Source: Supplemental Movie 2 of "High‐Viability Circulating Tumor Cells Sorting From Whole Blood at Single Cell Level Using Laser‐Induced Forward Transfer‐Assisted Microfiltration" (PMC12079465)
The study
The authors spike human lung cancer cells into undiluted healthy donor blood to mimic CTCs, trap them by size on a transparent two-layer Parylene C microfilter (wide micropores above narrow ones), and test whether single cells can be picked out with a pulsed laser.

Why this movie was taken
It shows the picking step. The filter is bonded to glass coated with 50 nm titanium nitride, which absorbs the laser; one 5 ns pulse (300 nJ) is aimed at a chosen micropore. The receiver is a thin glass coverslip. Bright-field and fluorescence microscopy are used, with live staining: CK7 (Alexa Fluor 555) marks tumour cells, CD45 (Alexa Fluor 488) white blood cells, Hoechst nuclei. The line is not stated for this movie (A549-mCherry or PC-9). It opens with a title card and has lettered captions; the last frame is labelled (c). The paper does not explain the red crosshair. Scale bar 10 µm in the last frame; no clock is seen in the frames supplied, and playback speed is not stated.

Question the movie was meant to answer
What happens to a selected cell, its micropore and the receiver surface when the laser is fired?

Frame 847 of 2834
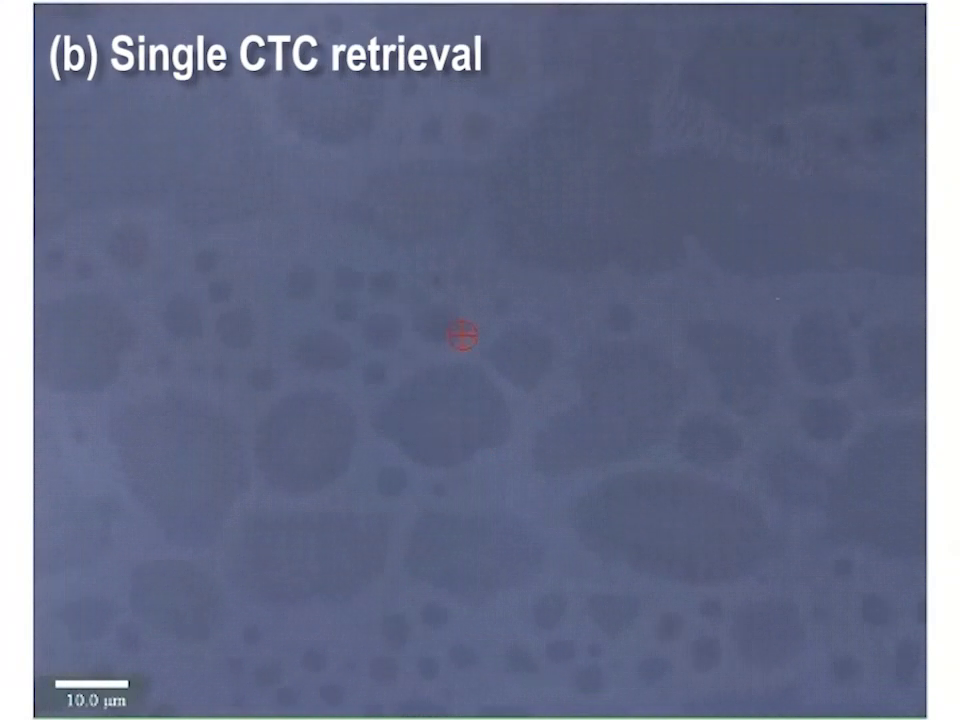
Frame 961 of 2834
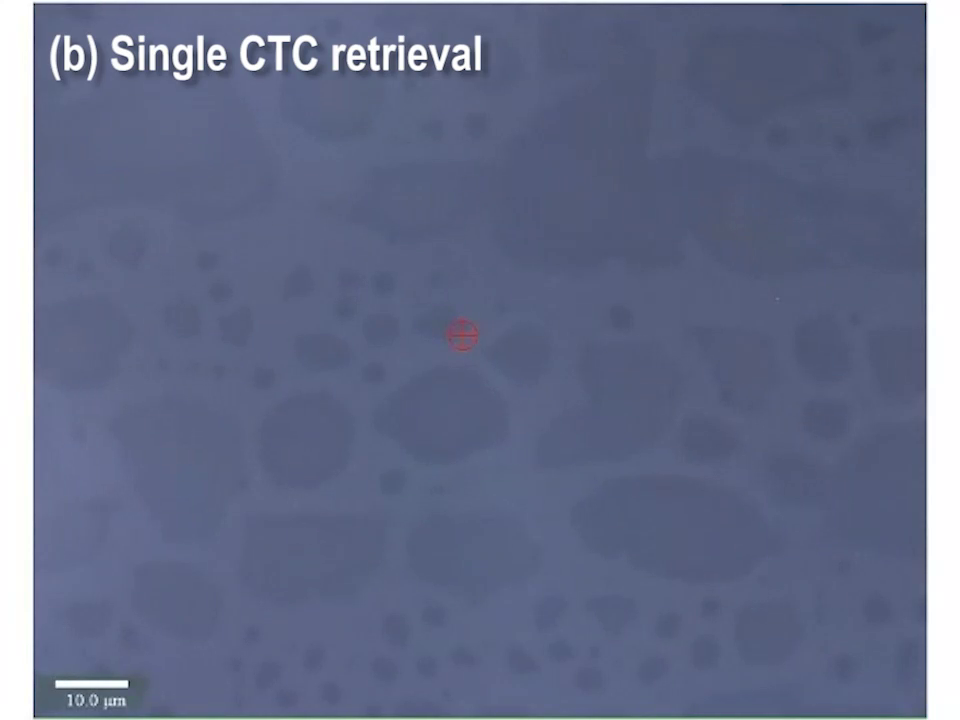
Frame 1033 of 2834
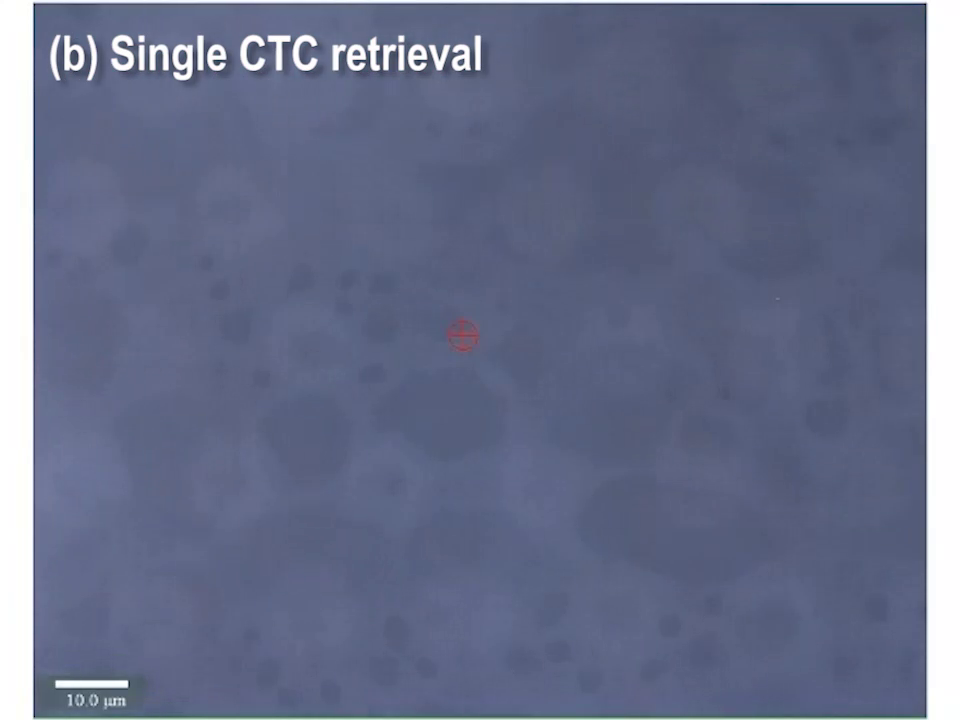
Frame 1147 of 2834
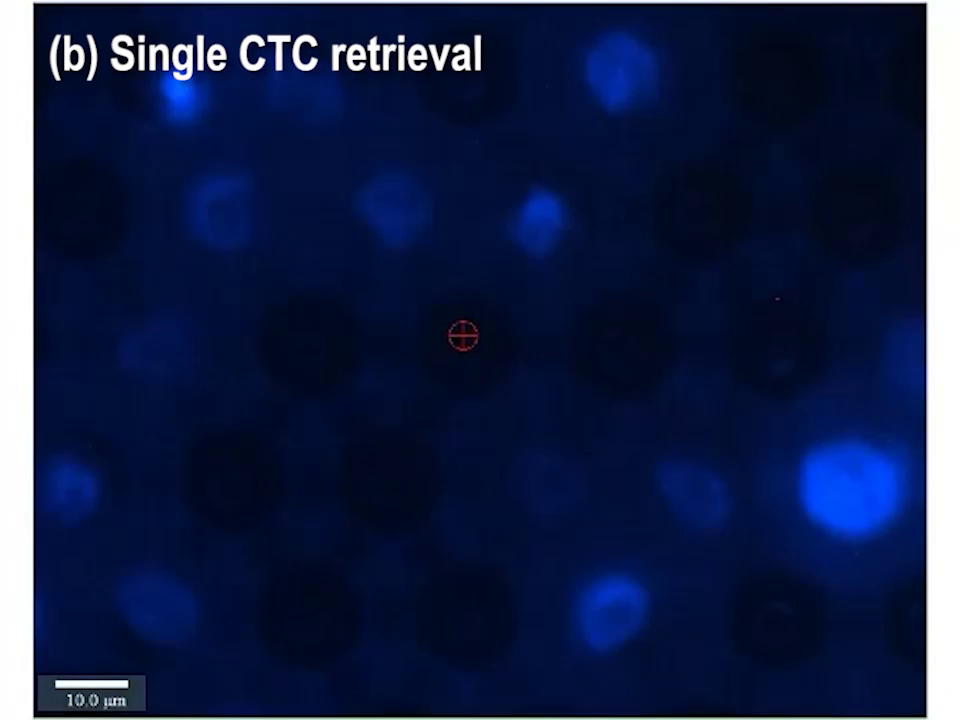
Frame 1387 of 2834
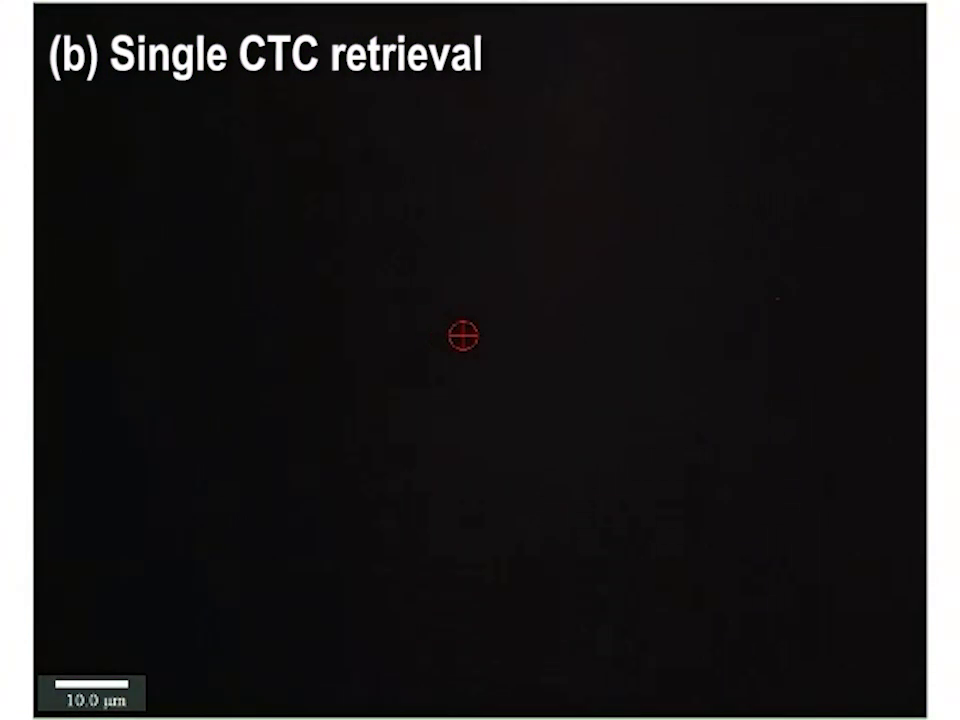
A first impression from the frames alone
The received cell apparently lies well off the firing axis, outside the field directly opposite its well. Seen: just after the flash (1033-1050) the receiver patches blur in place while the wells come into focus, so that receiver field lies on the optical axis of the targeted well. The same patches are seen again at 1435-1454 with no cell among them. The CK7-type body appears only after stage moves. By the scale bar the field is about 125 by 100 µm with the aim point near its centre, so the cell seems to lie at least 50 µm to the side. Inference: the pulse mark is off-centre in the opening by about 2-3 µm, so an off-centre bubble next to a well wall could tilt the jet. The cell could also have been carried sideways in spreading liquid, the coverslip may have been moved after 1454, or this may be another cell. For sorting, landing accuracy and cell identity depend on which is true.

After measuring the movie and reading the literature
Laser-ejected cell probably lands off-target, as known
In the single laser shot filmed, no cell is seen on the glass directly opposite the emptied well and one is found only after the stage is moved; this fits the roughly 400 µm scatter the same laboratory has already published for this kind of laser ejection, but the landing spot itself could not be measured.

Two tests the claim needs could not be made. After the shot, the glass opposite the well is shown only in bright field, never in the CK7 channel at the receiver plane. And the last stage moves happen in the dark, so the landing spot cannot be measured. Everything below is one shot, one well and one cell.

What is seen: the coverslip carries a pattern of liquid-like patches. These show faintly through the in-focus wells just before the shot and when section (c) begins, but not in between, so the receiver was apparently put in, withdrawn and put back. Just after the shot, patches and blurred wells share one image, and the patches lie under the flash. The pattern returns to within one pixel. The first reader was therefore right that this field faces the targeted well. No cell or new film appears there in the difference image, although the same kind of display clearly shows the cell and its film later. Contrast numbers alone do not separate the two fields, and change near the aim point is slightly above that farther out.

The operator then searches. A click brings the clicked point to the crosshair in all five moves that could be checked. A CK7 body enters at the edge near frame 1831 and is later centred. Guessing which stops in the dark were clicks gives 43-194 µm from the axis, but at least one stop elsewhere was not a click, and matching the final field to the survey map failed. The '50 µm or more' of the first reader is possible, not shown.

The tilted-jet cause is untested: the mark is only about 1 µm from the well centre. Two rivals stay open: the cell may have been on the other face of the glass, out of focus, or the body may be another cell, since a neighbouring well was already dark and debris lies on the receiver. Mild blur of the wells beside sharp patches hints at a short gap, which would make a large sideways flight harder.

The source paper gives efficiency and yield; no landing position was found, and Figure 4 shows the cell already centred. The same laboratory reported in 2024 that Gaussian-beam shots scatter single bacteria over about 400 µm. At most, this movie adds one probable example with a tumour cell in a well. Logged stage positions over many shots would settle it.

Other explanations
(a) Wrong surface, about 0.2: the patches viewed lie on one face of the 0.17 mm glass and the cell sits out of focus on the other. For: bright field in one focal plane only; the objective is drawn on different sides in Figure 4a and 4b. Against: in the final field similar shrinking patches share the cell's focus; patches with mildly blurred wells at 1016-1031 suggest a small patch-to-well distance. That small distance also speaks against the best explanation, because a short gap would make a large sideways flight harder. Not excluded. 
(b) Another cell, about 0.2: a neighbouring well was already dark before this shot and debris is on the receiver. Against: the targeted well did lose its CK7 and Hoechst signal (supplied frames 661, 1147, 1292). Similar shape does not prove identity. 
(c) Receiver slipped between the shot and the search, about 0.03: it was apparently withdrawn and returned, but within 0-1 px. 
(d) Landed on axis and carried in spreading liquid, about 0.05: no new film on axis just after the shot, though the change near the aim point is slightly above that farther out. 
(e) Off-centre pulse tilting the jet: a cause within the best explanation; one shot, offset about 1 µm, so untested. 
(f) Video dissolve instead of optics: a simulated dissolve gave partial r 0.9995 against 0.46, and the veil frames are constant over several frames; unlikely, though compression lowers r.

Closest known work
PMC11039905 (opened), same laboratory: 100 single E. coli ejected by Gaussian-beam LIFT were spread over about 400 µm on the receiver, against under 50 µm (flat-top) and under 100 µm (vortex); the Gaussian offset is ascribed to lateral thrust; a 0.17 mm cover glass about 0.5 mm away served as receiver, viewed by refocusing; in the culture runs the receiver was moved out of the light path while cells were viewed. Differs: bacteria on an open aluminium film; no microwell, TiN or tumour cell. What is left as new: at most one probable example with a tumour cell in a walled micropore. PMC5237295 (opened): single HeLa cells by LIFT; the passages read concern viability and number, not landing position. Not opened, leads only: PMC12492280 and PMC10834669, PMC8538086.

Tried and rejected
Automatic frame-to-frame registration of the survey failed at large jumps; replaced by guided matching and checked by unguided scans on known overlaps. Matching the final droplet field to the survey map gave nothing credible. First body tracking was swamped by screen edges, then redone. RMS contrast does not separate cell and patch fields. Treating every cursor stop as a click fails at (799,224), so the offset is given as a range only. The debris cluster as a mark of the old neighbouring shot: its offset (-53,+628 px) does not match that well (about +309,+272 px, read from the a check picture); origin unknown.

